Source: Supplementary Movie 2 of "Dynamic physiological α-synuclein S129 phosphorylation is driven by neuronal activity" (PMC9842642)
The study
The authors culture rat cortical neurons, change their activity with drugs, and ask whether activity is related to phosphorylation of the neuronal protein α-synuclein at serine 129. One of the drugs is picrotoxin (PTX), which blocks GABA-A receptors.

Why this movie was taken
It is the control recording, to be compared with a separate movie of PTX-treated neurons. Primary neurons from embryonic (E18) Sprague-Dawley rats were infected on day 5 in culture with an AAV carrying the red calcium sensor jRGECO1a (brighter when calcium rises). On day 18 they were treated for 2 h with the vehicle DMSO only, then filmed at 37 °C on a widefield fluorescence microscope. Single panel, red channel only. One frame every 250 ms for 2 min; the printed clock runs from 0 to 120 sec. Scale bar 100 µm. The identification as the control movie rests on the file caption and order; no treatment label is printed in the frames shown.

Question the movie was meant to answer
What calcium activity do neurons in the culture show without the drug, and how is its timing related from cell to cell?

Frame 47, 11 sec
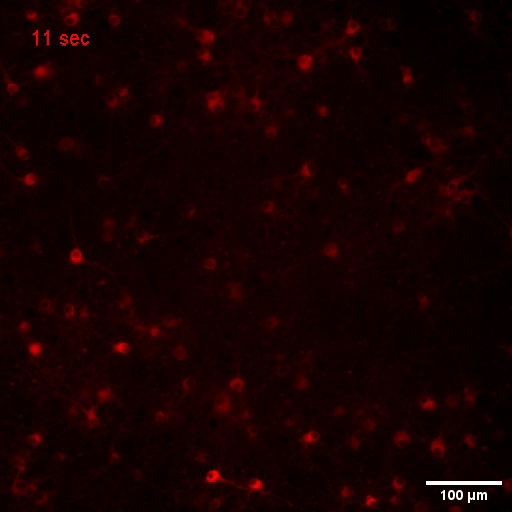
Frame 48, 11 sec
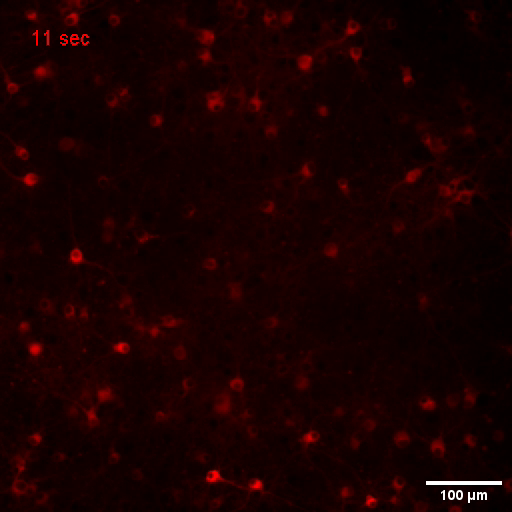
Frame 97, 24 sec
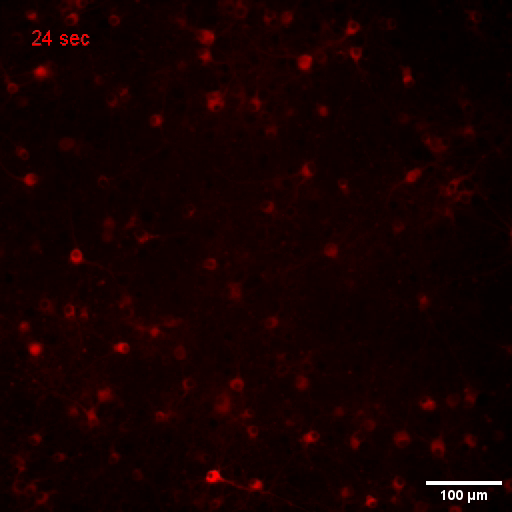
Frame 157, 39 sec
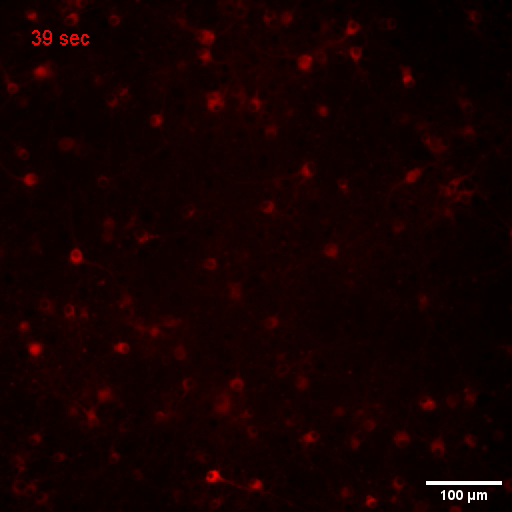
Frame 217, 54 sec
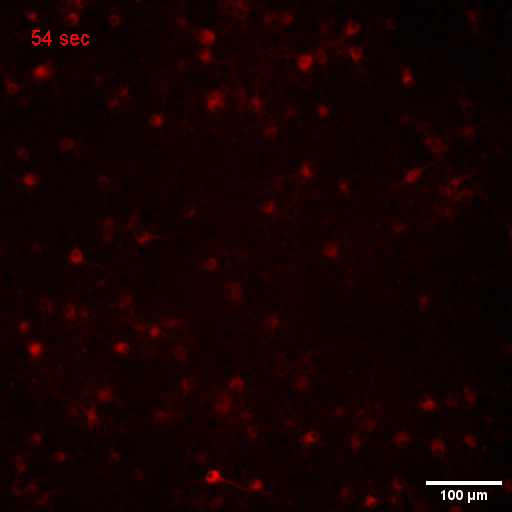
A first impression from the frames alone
A small distributed core joins almost every shared event while most active neurons keep other times, even with inhibition presumably intact. Seen: about 23 partial shared rises recur through the vehicle recording. The same few widely separated cells rise within about one frame of each other, while many somata stay flat or fire between events. Established: recurrent glutamatergic cultures generate network bursts, and GABA-A inhibition can limit recruitment. Inference: the baseline is neither asynchronous nor all-or-none. It looks like a stable, spatially scattered ensemble embedded in a more independent population. If so, PTX may enlarge an existing ensemble instead of creating synchrony from nothing, which changes how average activity should be related to α-synuclein phosphorylation.

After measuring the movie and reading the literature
Untreated neuron culture has a repeating synchronous core
In one untreated dish of rat brain cells, the same ten or so neurons spread across the view light up together about every five seconds, while more than half of the other active cells show no timing tie to them beyond chance.

What cannot be tested comes first. This is one untreated field filmed for two minutes. The movie cannot show whether a core starts the bursts, what synapses cause them, whether picrotoxin enlarges the same ensemble, or whether core cells carry more phosphorylated synuclein.

What can be seen is clear. Cultured cortical neurons often burst together, and the question was whether the same cells do so each time. Ten cells chosen only from the first half of the movie were tested in the second, using events read from the background between cell bodies. All ten joined all nine events; shuffled timing gave about 0.2, at most 0.58. The result weakens to 0.82 only when three events are left for choosing the cells. Over the whole movie there are 23 events, one per 5.3 s, with all ten strict-core cells in 19 of them. Membership is not explained by firing rate.

Several measurements narrow the claim. The core has no sharp edge: 14 to 21 of 110 cells join at least 80% of events, depending on the threshold, and about 13 more join only some. Roughly a third of other active cells (27 of 76 to 32 of 88) are also tied to the events; the majority are not. Core cells are spread out, but no more than chance. Without them, the remaining cells give only two to four population events in the second half. Raw traces are badly contaminated by shared glow: 66 of 100 empty spots appear to join half the events, falling to three after subtraction. How many cells are truly flat depends on the threshold.

In the one picrotoxin field, 74 of 102 cells join at least 80% of events after the same correction, against 21 of 110 here, and bursts come every 2.3 s. Inhibition limiting recruitment is a reasonable inference, not shown here.

The paper plots one pooled synchrony number and a frequency histogram, which agrees with my rates, plus an electrode raster with two control bursts. I found no account of which cells take part. The nearest opened study reports 37% of active mouse cortical neurons joining bursts, and more when inhibition is blocked (PMC7254676). In rat networks participation falls as interneurons rise (PMC8326976). What remains is cell identity carried from one half of a movie to the other: a well-measured case of a known kind. A possible delayed second ensemble of four cells was found after the fact and holds in one half only.

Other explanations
1. Shared neuropil or out-of-focus glow makes the core: about 3%. For: raw placebo spots follow events (66 of 100 join >=50%). Against: with full subtraction only 2 of 100 placebo spots against 21 of 110 somata join >=80%.
2. Membership is only firing rate, brightness or detector noise: about 5%. For: rho 0.37 with rate, 0.22 with contrast; lax onsets are noisy. Against: rate-matched bins span 0-1, strict onsets give the same held-out result.
3. A continuum of coupling with no discrete core: about 60%, compatible with the main account. For: broad histograms, 14-21 cells depending on threshold. Against: a modest upper bump, two correlated clusters.
4. Drift, compression or lamp flicker: <1%; no drift, and other cells have other event times.
5. Core is one cell type: cannot be tested, no marker.

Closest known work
NEAREST: PMC7254676 (opened): calcium imaging of mouse cultures at DIV15; in wild-type cortical cultures 37% of active neurons join network bursts, interval ~10 s, with independent spikes besides; bicuculline raises participation. Left as new here: the same individual cells make up the core, predicted from one half of a movie to the other, in DIV18 rat cortex; the passages I read there do not follow individual identity.
PMC8326976 (opened): rat cortical networks; burst participation per neuron falls from 100% to 72% as interneurons rise, and all cells join when GABA is blocked (cited from earlier work).
PMC6739638 (opened): synchronised and non-synchronised clusters coexist in organoid-derived human networks.
PMC4815764 (opened): repeating sub-populations within bursts of dissociated rat cortical neurons.
PMC9203058 (opened): hub and rich-club neurons in hippocampal cultures.
PMC3866384 (opened): almost the whole population joins bursts even with inhibition active, so partial bursts are not universal.
Not opened: PMC4802718 (PTX raises synchrony in mouse cortical cultures, abstract only), PMC4673430 and PMC3704672 (burst-predicting and leader neurons, abstracts only).

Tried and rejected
First onset detector's noise estimate rose with the signal and missed most PTX events; replaced, after which PTX gave 52 events (positive control).
'Core cells are farther apart than random': rejected, p=0.13.
'Core leads bursts': unresolvable; cell medians -42 to +105 ms, per-event SD 175 ms.
'Other cells avoid core events': rejected as a rule; 6 of 84 avoid (uncorrected p<0.05), 33 enriched.
Late wave: no lag beyond 2 frames exceeded the null; 14 of 84 single cells late-enriched, uncorrected.
Events defined without the core in half 2: only 2-4, the core joined 100% (middle and strict) or 75% (lax), too few to rest on; replaced by the neuropil-defined test.
ROI 4 looked like part of the late group but is not correlated with it.

